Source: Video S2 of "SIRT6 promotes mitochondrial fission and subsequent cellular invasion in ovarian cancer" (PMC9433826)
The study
The authors raise or lower the level of SIRT6, an NAD+-dependent deacetylase and ADP-ribosylase, in cultured human ovarian cancer cells and examine metabolism, mitochondria, the actin cytoskeleton, migration and invasion.

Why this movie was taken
It is the SIRT6-overexpression half of a live-imaging pair; Video S1, not shown here, is the untransfected control. PA1 cells were transfected with a SIRT6-Flag expression plasmid (the paper's overexpression experiments are generally done about 24 h after transfection) and stained with MitoTracker Green, a dye that labels mitochondria. Green signal is therefore mitochondria; nothing else is labelled, so cell borders and nuclei are not marked. Live confocal microscopy, single panel, 26 frames, 696 by 616 pixels. No clock, scale bar or label is visible in the supplied frames, and the frame interval and total duration are not stated in the text. It is not stated whether frames are single optical planes or projections.

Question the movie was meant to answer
What do the shape, length, connections and positions of mitochondria do over time in cells overexpressing SIRT6?

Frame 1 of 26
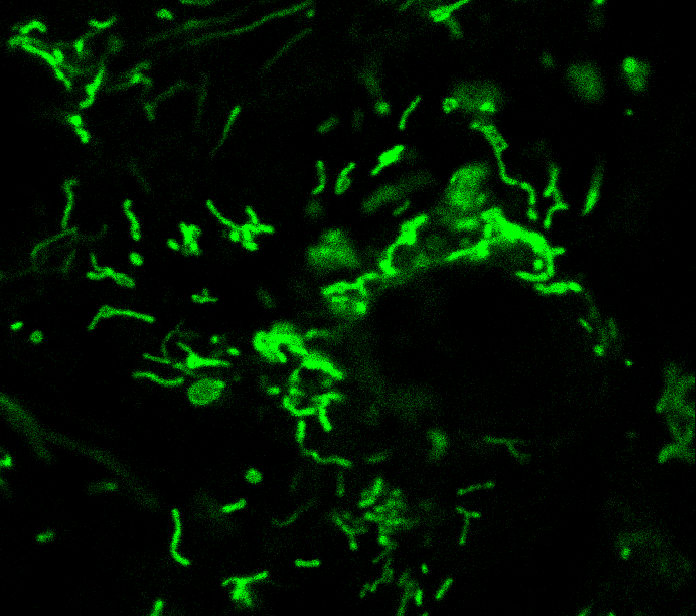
The mitochondria of this SIRT6-transfected PA1 cell form a mixed population, part clustered network and part separate pieces. Mitochondria normally fuse through mitofusins and OPA1, divide through DRP1, often where ER and actin constrict them, and travel mainly along microtubules, so their shape at any moment reflects the balance of these processes. SIRT6 could shift that balance indirectly, through its effects on metabolic genes or the cytoskeleton; the movie asks how the organelles behave when it is raised.

At the start, thick, branched and looped mitochondria crowd along one side of a large unlabelled region, probably the nucleus, where perinuclear mitochondria commonly gather. Farther out, the cytoplasm holds mostly separate short rods, curved threads, small branched clusters and a few dots. A rounded body with a brighter rim, left of the perinuclear cluster, may be a swollen or ring-shaped mitochondrion, though dye in another compartment is possible. Fainter long threads toward the edges may lie in neighbouring cells or out of focus, and apparent gaps may be mitochondria leaving the focal plane.

One frame cannot show whether the short pieces arose by fission, nor, without the control, whether SIRT6 caused this arrangement. Dye brightness is also not a clean measure of membrane potential.

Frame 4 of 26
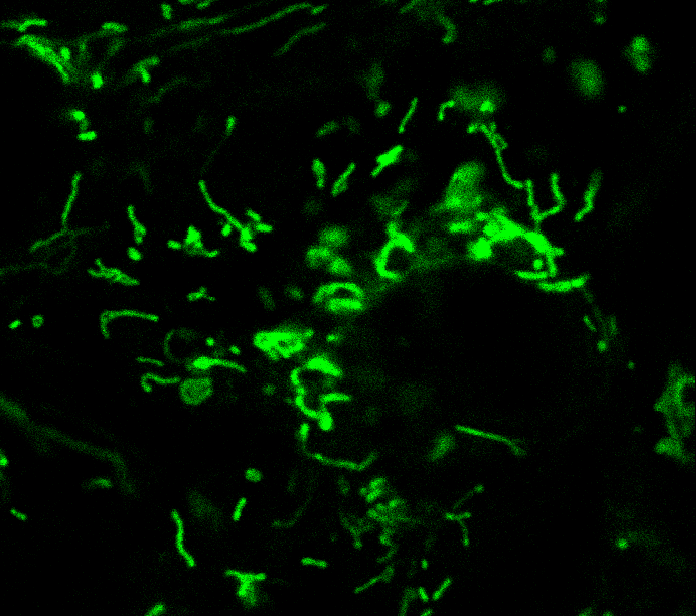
The perinuclear network is being remodelled locally, and division probably accounts for part of it. A thin bridge joining two thick segments beside the presumed nucleus persists at first, then disappears; the segments remain apart, one as an arch and the other as a nearly closed loop. Recoil of both sides fits fission, probably DRP1-driven, better than the bridge simply leaving focus, though a single plane cannot exclude that.

Other mitochondria make new contacts. Below the loops, a thread lengthens to take in the place of a faint neighbouring piece, and on the far upper side of the perinuclear cluster two separate branches meet in a U. These could be fusions or just touching, since no exchange of contents is tracked.

Peripheral rods mostly bend, pivot or shift by short distances while the nuclear outline stays put, so the organelles are moving rather than the whole cell. The rounded body persists, without resolving its identity. Whether SIRT6 alters these rates needs the control.

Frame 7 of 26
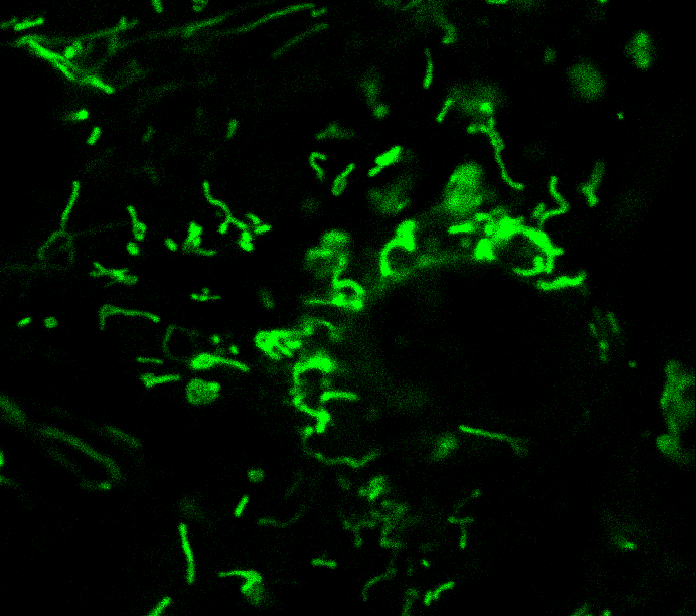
The mitochondria are being pulled and re-routed as well as cut and joined. From the base of the nearly closed loop beside the presumed nucleus, a thin, straight tubule extends into the cytoplasm and persists, while the loop narrows and its arch reaches up toward neighbouring mitochondria. In other cells kinesin can draw such tubules out along microtubules, so motor pulling is probable here; a thread tilting into focus is the alternative.

Both contacts noted earlier prove short-lived. One arm of the U quickly shrinks to a stub, by retraction or loss of focus, leaving the other arm with a new short side branch. The thread below the loops separates from its neighbour, then meets it again, which favours touching or brief fusion over stable merging.

Farther out, one rod travels away from the nucleus, probably along a microtubule, while many neighbours barely move, so transport is selective. The rounded body loses its clear rim and looks more filled, with one bright side, still without resolving its identity.

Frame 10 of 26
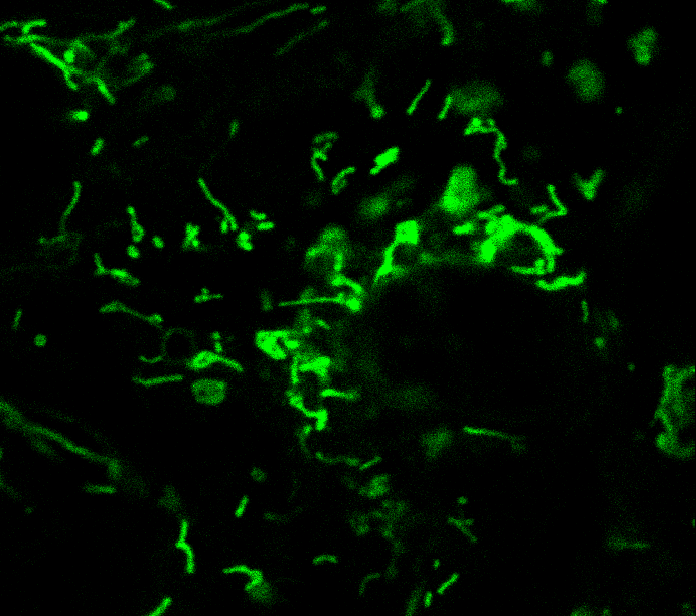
The tubule pulled from the perinuclear loop keeps lengthening and then partly shortens, as expected if motors pull against membrane tension and sometimes let go. It reaches its greatest length with its tip curving toward the neighbouring cluster, then becomes shorter and straighter. Meanwhile the loop opens into a hook, so its membrane may be feeding the tubule, though tilt out of focus could mimic both changes. The arch on the other side of the lost bridge grows a tapered tip back toward the hook, narrowing the gap without visibly rejoining it.

Farther out, the rod that had travelled away from the nucleus turns round and recovers more than half of its outward trip, so its transport is bidirectional, probably with opposing motors taking turns. A branched mitochondrion separates into a long rod and several short pieces, by fission or by loss of a simple contact, and the thread below the loops loses its end piece again. A small hooked mitochondrion instead gains contact with a piece above it. A straight peripheral rod abruptly kinks, suggesting cytoskeletal pushing or pulling.

The rounded body again shows a rim, now with dark internal spots, so its earlier filled look was not lasting.

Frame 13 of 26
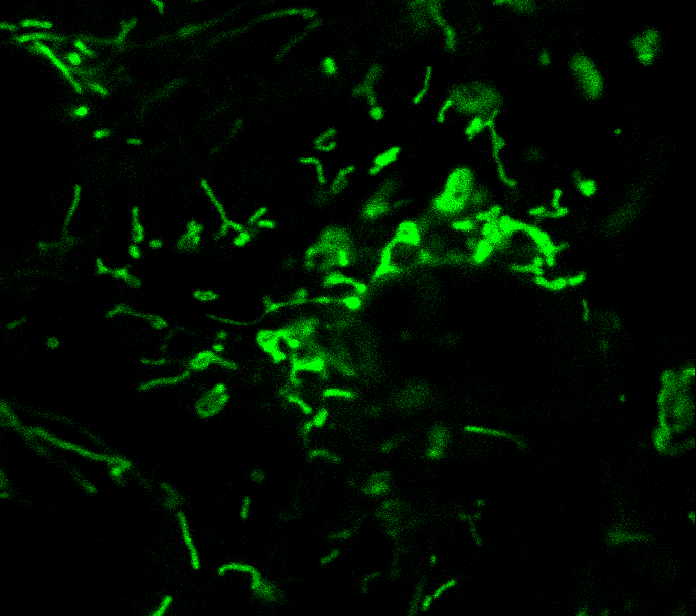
The perinuclear tubule resumes growing, and its newest part is drawn out much finer than the rest. Its tip first meets a faint fragment, which stays on as a side branch, so fusion is plausible there. A short process then leaves this junction and lengthens quickly into a thin, curved thread reaching into the peripheral cytoplasm. Such rapid, directed thinning fits kinesin-driven pulling along a microtubule better than slow growth. The thread may simply be tilting into focus, but its stepwise advance from a fixed junction argues against that.

Division may continue elsewhere: the chain beside the nucleus below the tubule thins, then breaks into short pieces, although each gap could be focus loss. Two other junctions look more like reversible contacts. The small hooked mitochondrion parts from the piece it had met, leaving a hook and a bent rod. The long rod that had come away from its branched neighbour touches the thick piece again, so their earlier parting was not final. Meanwhile, a peripheral rod swings into contact with a small looped mitochondrion.

The kinked rod straightens almost at once, so its bend was elastic and the force brief. The rounded body becomes oval with a bright end, suggesting a deformable compartment.

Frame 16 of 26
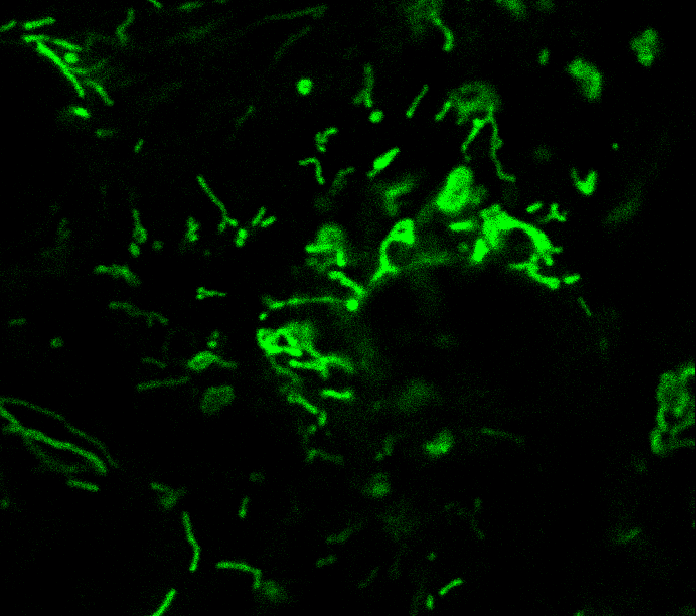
The mitochondria show that motor-drawn tubules are easily lost here. The fine thread collapses to a short tail almost at once, while the thicker tubule behind it stays anchored beside the nucleus. Such quick recoil fits motors letting go under membrane tension, although breakage or focus loss is possible. The tail bends toward the cluster below, then a dot lies detached beyond the tubule's end, perhaps pinched off.

A similar process starts farther from the nucleus, where a compact mitochondrion sends out a thin, curved tubule that then straightens. A round mitochondrion nearby waits, then jumps sideways, keeping nearly the same distance from the nucleus, as in stop-and-go transport along a microtubule that runs past the nucleus rather than toward it.

Joining and separation both continue. Two pieces of the broken chain below the tubule meet end to end, so that break was partly reversed. At the opposite side of the perinuclear network, a terminal piece separates, rejoins and separates again, suggesting contact rather than lasting fusion. The rounded body again dims and loses its rim, probably by shifting in focus.

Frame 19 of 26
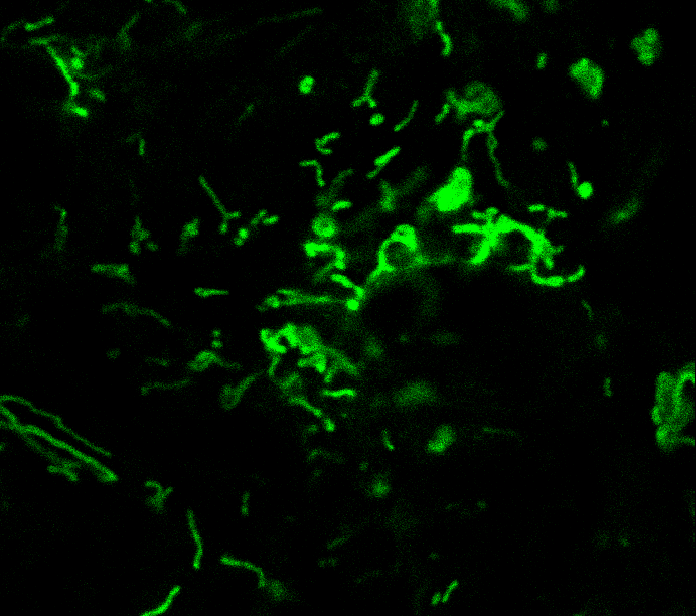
The perinuclear network now favours contact over separation, though few of its contacts are secure. The arch beside the presumed nucleus bends round toward a ring, while the hook across the gap stays an open V. The arch's tapered base reaches toward the elbow of the hook, but the link is no brighter at its weakest point than haze that lay along the nuclear edge before, so the bridge is not clearly remade. A rod near the arch and the network's unstable terminal piece also make contact, though neither proves fusion.

The pulled tubule keeps its anchor, but its outer end forks into two fine strands, perhaps by motors drawing on separate points or a neighbour aligning alongside.

Mitochondria also change shape without obvious exchange. On the far side of the network, a V-shaped one quickly rounds into a bead with a thin tail and stays so, as if tension on one arm were released. The dim rounded body resolves into a hook with a tail toward the cluster, favouring a curled mitochondrion, unless another came into focus there.

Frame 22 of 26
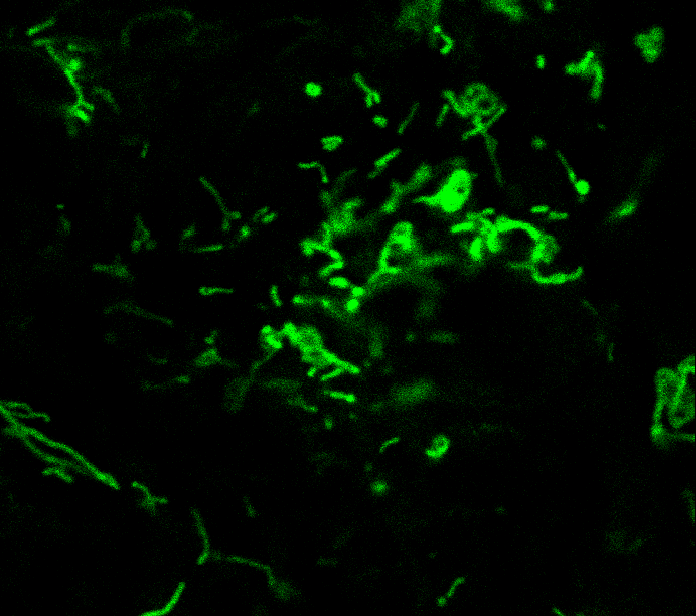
The mitochondria now show both sides of their pulling mechanics: tubules drawn out and tubules released. Above the arch, a swollen-looking mitochondrion sends out a pointed tip that quickly becomes a thin process and persists, as if a motor gripped one spot while the rest stayed bulky. Meanwhile, in a neighbouring elongated group, one long thread shortens rapidly and then more slowly, curling at its end while the thread beside it stays put. That is probably recoil after lost attachment, though focus loss could contribute.

The forked perinuclear tubule loses its outer end; a short rod stands apart while the stump keeps its anchor, suggesting fission of a stretched tubule. Farther out, two peripheral rods approach end to end, but only a faint, blurred stretch links them, too weak to show that they have joined.

The strand between hook and arch becomes a broad, blurred band along the nuclear edge with no clear join. The former rounded body closes into an oval, then fades to a faint tail, still favouring a curled mitochondrion moving through focus.

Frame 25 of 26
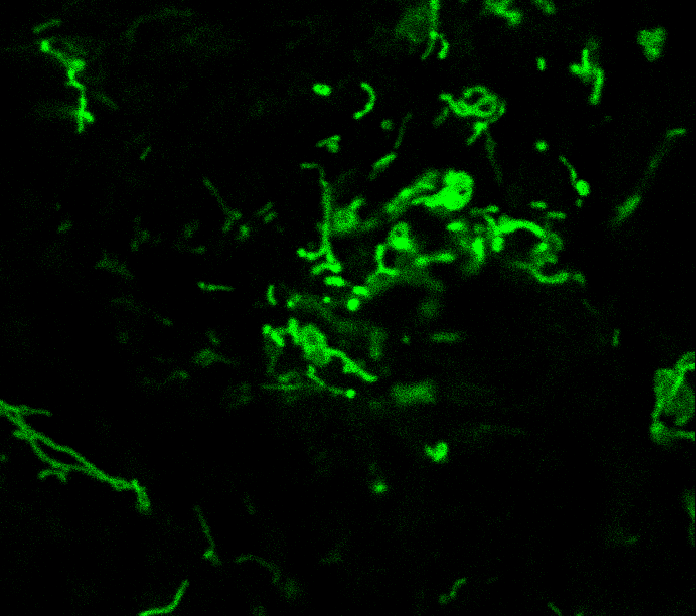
The mitochondria now combine a lasting new contact with the break-up of the pulled tubule. The clearest contact is in the neighbouring elongated group, where the long thread and a small forked piece close their gap and stay together, while the recoiled thread beside them uncurls. Beside the perinuclear cluster, a branched mitochondrion unfolds its zigzag, and a straight tubule then appears between it and a hooked rod farther out. A blurred strand already lay along much of that path and no growing tip is seen, so the tubule more likely rose into focus than grew, although its join to the hooked rod looks new.

The shaft of the pulled tubule gives way to separate dots between its bright base and the stranded short rod, fitting fission of a stretched tubule, with focus loss the alternative. The faintly linked peripheral rods part at once and stay apart. A peripheral mitochondrion on the opposite side sharpens into a long process with a bent tip, fitting motor pulling or tilt into focus. A distinct rod also sharpens beside the arch, on the side away from the hook.

The untransfected cell of Video S1 also extends a long tubule toward its neighbours, so tubule growth alone is not a sign of raised SIRT6.

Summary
Mitochondria in these SIRT6-transfected PA1 cells are continually reshaped, probably by motor pulling, membrane tension, fusion and fission, within a stable overall layout. No clock is shown, so times are frame numbers; the last frame is blank. From frame 1 to 25, a branched, looped network stays beside the presumed nucleus, with separate rods and dots farther out. By frame 7 a tubule extends from the perinuclear loop. By 13 it has drawn out a fine thread, which collapses by 16. The remaining tubule forks by 19, breaks near 22 and is reduced to dots by 25, with its bright base still in place. Elsewhere, end-to-end contacts form and often reverse, and some mitochondria probably divide. One rod travels outward by frame 7 and most of the way back by 11.

Peripheral mitochondria fade steadily, covering about 18% of one peripheral region at frame 1, 12% at 13 and 2% at 25, while blurred bodies near and over the nucleus sharpen. The perinuclear group keeps its brightness, so focal drift explains this better than bleaching or organelle loss. The bridge lost early vanished within one frame while both its segments stayed sharp, which suggests a real separation. The "swollen" mitochondrion above the arch was probably a curled or clustered one out of focus.

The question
The movie answers this partly. Mitochondria remain a mixture of short pieces and connected tubules, seen in frames 1, 13 and 25. Individual shapes change: tubules lengthen and retract (7–22), pieces separate (9, 12, 22), and others meet end to end (16, 25). I see no convincing net shift toward fragmentation or elongation, and drifting focus makes counts over time unreliable. Several gaps rejoin and several contacts part, so most are not proven fissions or fusions.

The untransfected cell of Video S1 looks different: its mitochondria form long, joined threads running into tapered extensions. In the first frames, its largest connected piece holds about 43% of the mitochondrial length, against 13–17% here. That fits a more divided population with SIRT6, but it compares one field each, with different cell shapes, unmatched scale and neighbouring cells in this field. Work in podocytes would predict the opposite: there, SIRT6 loss increased DRP1-linked fission and overexpression reduced angiotensin-induced fragmentation [PMC9528772]. The short pieces were already present at frame 1, so their origin is unseen. Without a time scale and more cells, neither rates nor a SIRT6 effect can be judged.

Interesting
1. The tubule's base stays in nearly the same place from frame 7 to 25 while its outer end extends, forks and breaks up. This could be a tether to ER, nuclear envelope or cytoskeleton. In other cells, KIF5B-driven tubules arise mainly at ER contacts [PMC7478960]. Persistence is fairly sure, tethering a guess. Test: image ER, microtubules and actin together, then disrupt each.

2. Mitochondria draw out fine tubules that collapse (13–16), and one kinked rod straightens at once (10–11). The control cell also grows a long tubule (its frames 9–17), but that one stays out to the end. SIRT6 might therefore affect how long tubules last rather than whether they form; with one tubule each, this is only a guess. Test: fast volume imaging with labelled microtubules, with KIF5B knockdown or nocodazole, in many SIRT6-high and control cells.

3. Several mitochondria form rings or coils: the arch beside the nucleus (19) and the bodies above it, which resolve into loops and a ring with tails (25). They could be curled tubules, self-fused rings or stressed organelles. Looped shapes are clear, their cause is not. Test: volume super-resolution or electron microscopy, matrix photoactivation to check continuity, and a membrane-potential dye.

